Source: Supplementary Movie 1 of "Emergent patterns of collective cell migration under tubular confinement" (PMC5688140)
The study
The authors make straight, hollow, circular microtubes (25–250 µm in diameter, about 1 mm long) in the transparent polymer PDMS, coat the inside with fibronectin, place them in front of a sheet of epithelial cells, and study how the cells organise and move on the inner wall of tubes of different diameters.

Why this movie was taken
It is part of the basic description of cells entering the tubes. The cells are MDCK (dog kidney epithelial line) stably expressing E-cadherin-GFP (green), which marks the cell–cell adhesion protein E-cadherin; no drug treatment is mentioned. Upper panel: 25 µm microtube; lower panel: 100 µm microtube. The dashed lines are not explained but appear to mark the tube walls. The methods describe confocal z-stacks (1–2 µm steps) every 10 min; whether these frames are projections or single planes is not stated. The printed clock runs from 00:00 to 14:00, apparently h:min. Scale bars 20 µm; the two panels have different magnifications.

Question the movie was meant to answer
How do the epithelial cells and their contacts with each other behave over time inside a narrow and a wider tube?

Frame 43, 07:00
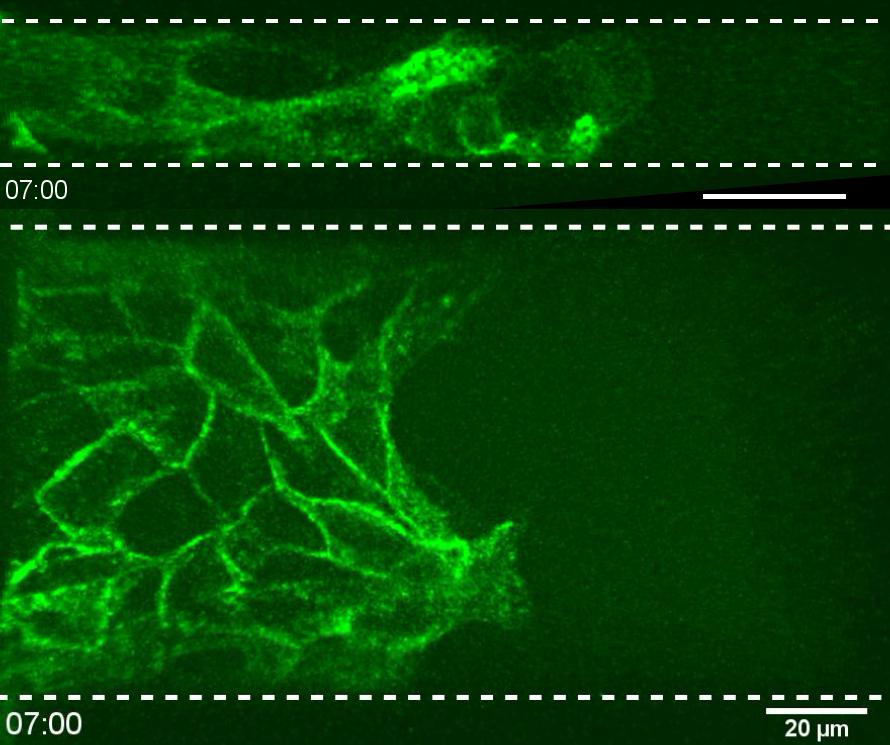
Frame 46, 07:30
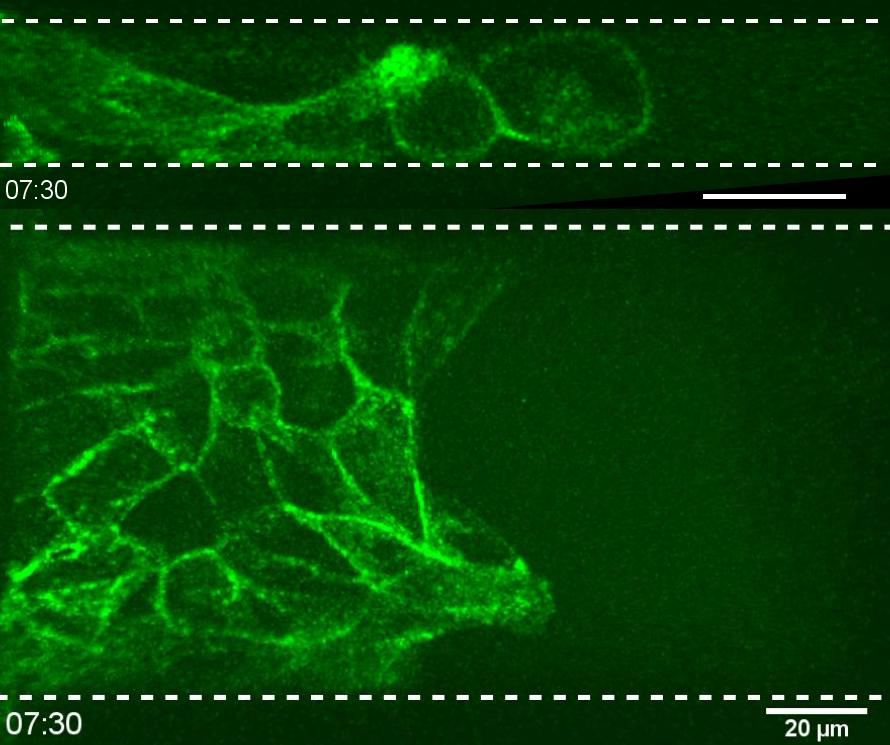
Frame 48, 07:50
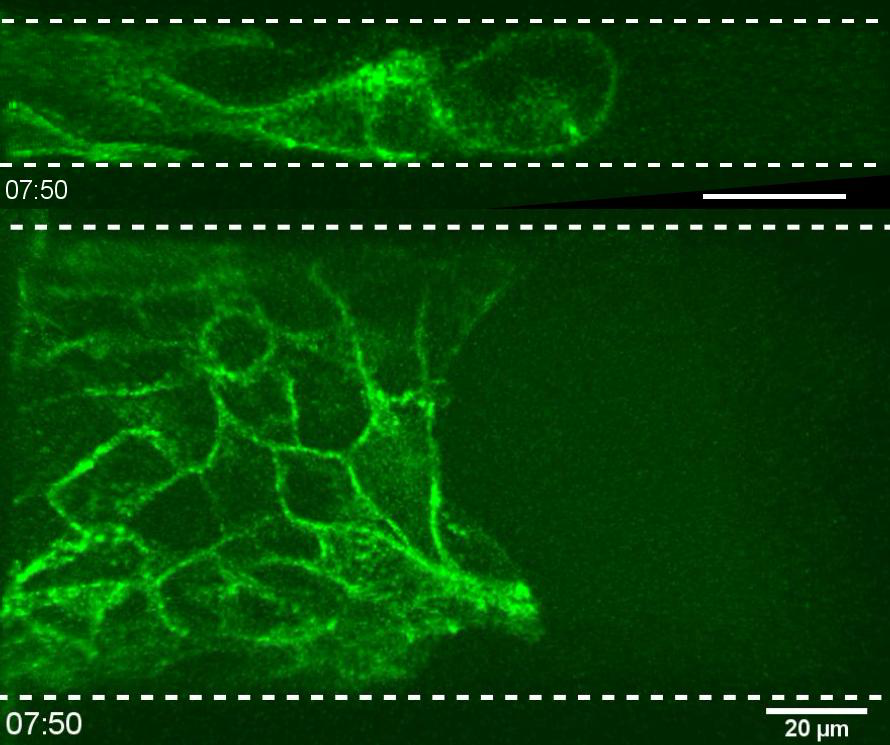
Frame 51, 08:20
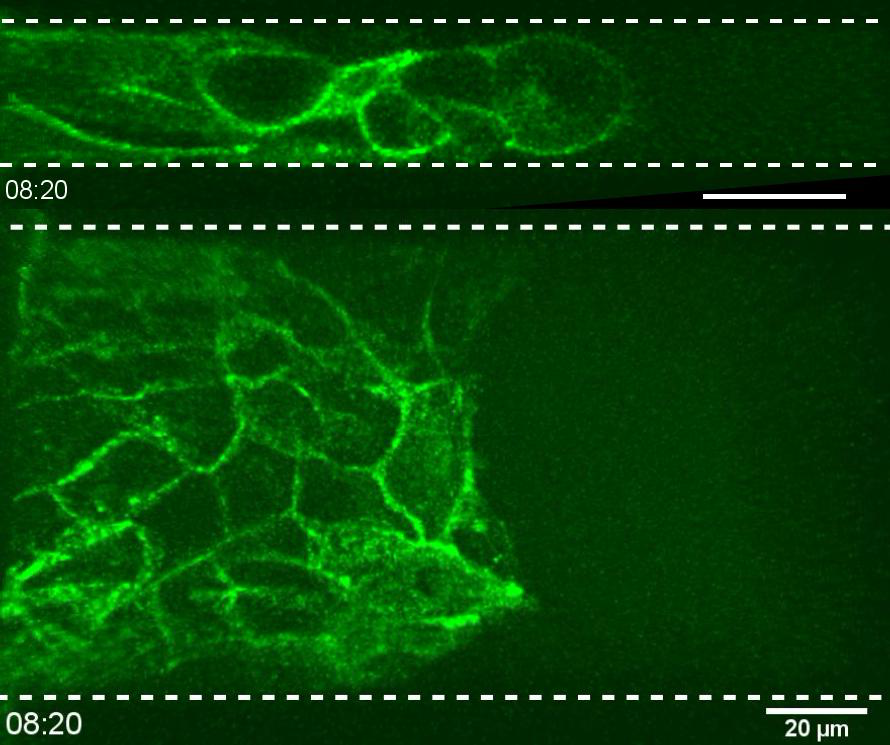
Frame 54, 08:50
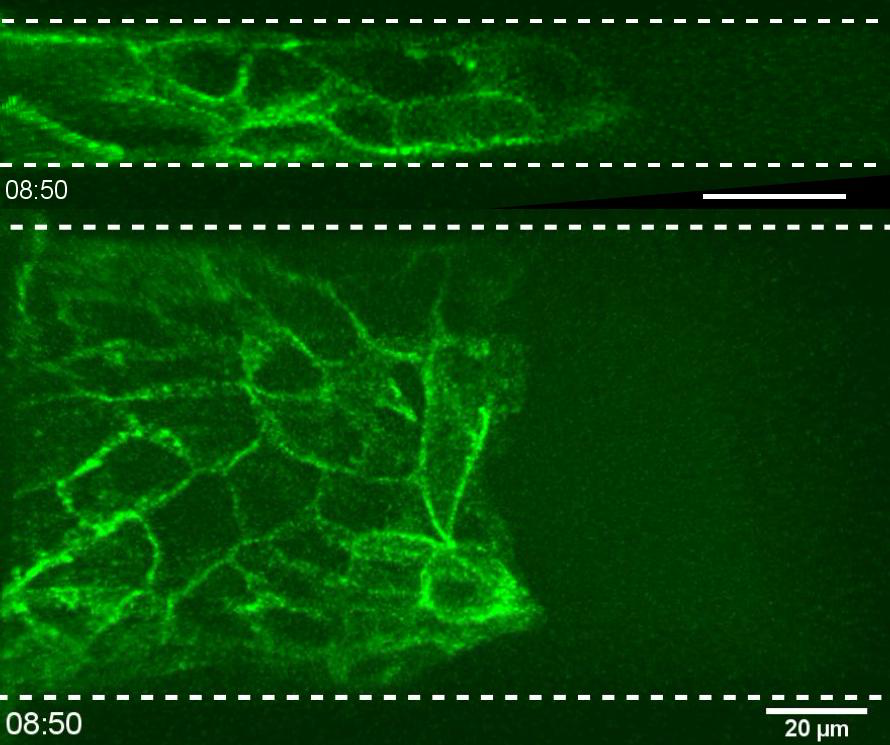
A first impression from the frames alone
A straight E-cadherin-rich band lies along a mostly free edge, and a protrusion comes out where the band opens. The frames show a sharp, straight border from 07:10 to 08:00 facing mostly empty wall. At 08:10 it breaks, and diffusely labelled membrane extends about 7 µm through the opening by 08:20. E-cadherin normally concentrates where a partner cadherin is present, so a bright free edge is unexpected. It may be tied to a contractile cable that holds back the lamellipodium, or it may be a true junction with a cell too thin to see.

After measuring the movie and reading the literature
Bright cell edge: part hidden contact, part bare
At the front of a kidney-cell sheet in a tube, a straight line of the adhesion protein E-cadherin proved to be partly an ordinary contact with a very thin neighbour and partly a seemingly bare edge that dimmed over an hour, and there was no sign that it held the cell back.

What cannot be tested comes first: there is no actin, myosin or membrane channel, no ablation, and one break sampled every ten minutes. Cause is therefore open.

E-cadherin gathers where two cells touch, so a bright straight line on an edge facing bare wall looks odd. The line at 07:10-08:00 in the 100 µm tube is real, but it is two things joined end to end.

Its lower half faces a cell. In 6 of 6 frames a dim, thin cell fills the corner between the line and the leader. Earlier, a rounded front cell divides at about 04:00; one daughter flattens against the line and a thin strip persists in front, later only in the lower corner. That this is the same cell is inferred.

The upper half has no visible partner. Between frames 44 and 49 it dimmed from 175-203 to about 145, while the covered half went from 208 to 235. Neither bleaching nor focus explains that. A junction whose partner drew back would, and before this edge became bright at the front, a bright line already lay behind the front in 89 of 99 rows.

The evidence is not one-sided. A second band (frames 55-64) also dimmed at its exposed top, but only after rising from 144 to 209. Of 8 bright-edge episodes, only 3 clearly began as a line already behind the front. Part of the first edge looked bare and bright well before frame 44. Gathering of E-cadherin at a bare edge, or steep membrane seen in projection, stays possible.

At 08:10 the upper half breaks and the front jumps about 6 µm. A restraining cable is weakly supported. The upper corner was already moving, about 10 µm by 08:00; the line moved about 8 µm before it broke; and a band was back on the new front while it still advanced. Over the whole movie bright edges were not slower (rho 0.05, within the null), though this pooled test had no positive control. Rows losing brightness did advance more, but that measure is partly circular.

None of the three other movies opened shows E-cadherin. The passages and figures consulted in the source paper do not treat it, and its Supplementary Fig. 3 shows a concave front without such a band. Cables at concave MDCK edges, with lamellipodia where cables weaken, are known. What is left is modest: E-cadherin dimming on an apparently bared edge, in two bands. E-cadherin with a membrane marker at one-minute sampling would test it.

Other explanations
1) Contractile cable with E-cadherin gathered on the bare edge, releasing a protrusion where it opens (about 25%). For: straight shape, concave edge; loss and advance fall in the same 10-min step in 1 of 1 break; the second band's rise while bare; rows that lost brightness advanced more (2.3 against 0.5 µm per step, 412 and 1,682 row-steps), though this is partly circular because advance moves the ridge out of the 14-px window. Against: about 8 µm advance before the break; corner protrusion about 30 min earlier; a band re-forms while the front advances; edge brightness does not predict slower advance over the movie (rho 0.05, inside the time-shift null -0.10 to 0.05). That null result is weak: it pools contacts and bare edges and measures x only, and no positive control was run.
2) A partner too thin to see along the upper half too (about 20%). For: one exists just below. Against: outside signal at background.
3) Steep membrane or fold in projection (about 10%, or a contribution). The plain free edge relative to its own interior, (87-57)/(69-57)=2.5, is similar to the exposed band's ratio, so not excluded.
4) Focus, drift or bleaching: under 5%; the covered part and background stay steady.

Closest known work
Nearest opened: PMC4510701 (passages by keyword), MDCK gap edges: actomyosin cable strongest at concave edges, lamellipodia where it is weaker, crawling released by ablation or myosin inhibition. Same: the proposed cable-protrusion relation. Different: actin and pMLC on flat gaps; the passages read do not describe an E-cadherin line. Its reference list names Danjo & Gipson 1998 (E-cadherin junctions anchoring purse-string filaments at a wound's leading edge), known by title only.
PMC13089918 (passages by keyword): E-cadherin rises in the first row of scratch-wounded keratinocytes; row averages, fixed cells.
PMC12527913 and PMC4728362: abstracts only; concave edges move purse-string-like; up to half of immobile junctional E-cadherin is non-adhesive.
Left as new: only the dimming of E-cadherin on an apparently uncovered edge, 2 bands.

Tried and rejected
Bright edges move less: no relation. All bright front edges are uncovered junctions: 3 of 8 episodes clearly, so not claimed. Time-from-exposure curve (195-203 for 40 min, then 127-162): the rows fall from 19 to 11, so not used as a decay time. Ridge tracing in frames 34-43 and 50-51 jumped to other junctions and the a check row classifier also picks interior ridges; both used only with that warning. Frame 85 is brighter than the rest and left out of displacement tests.

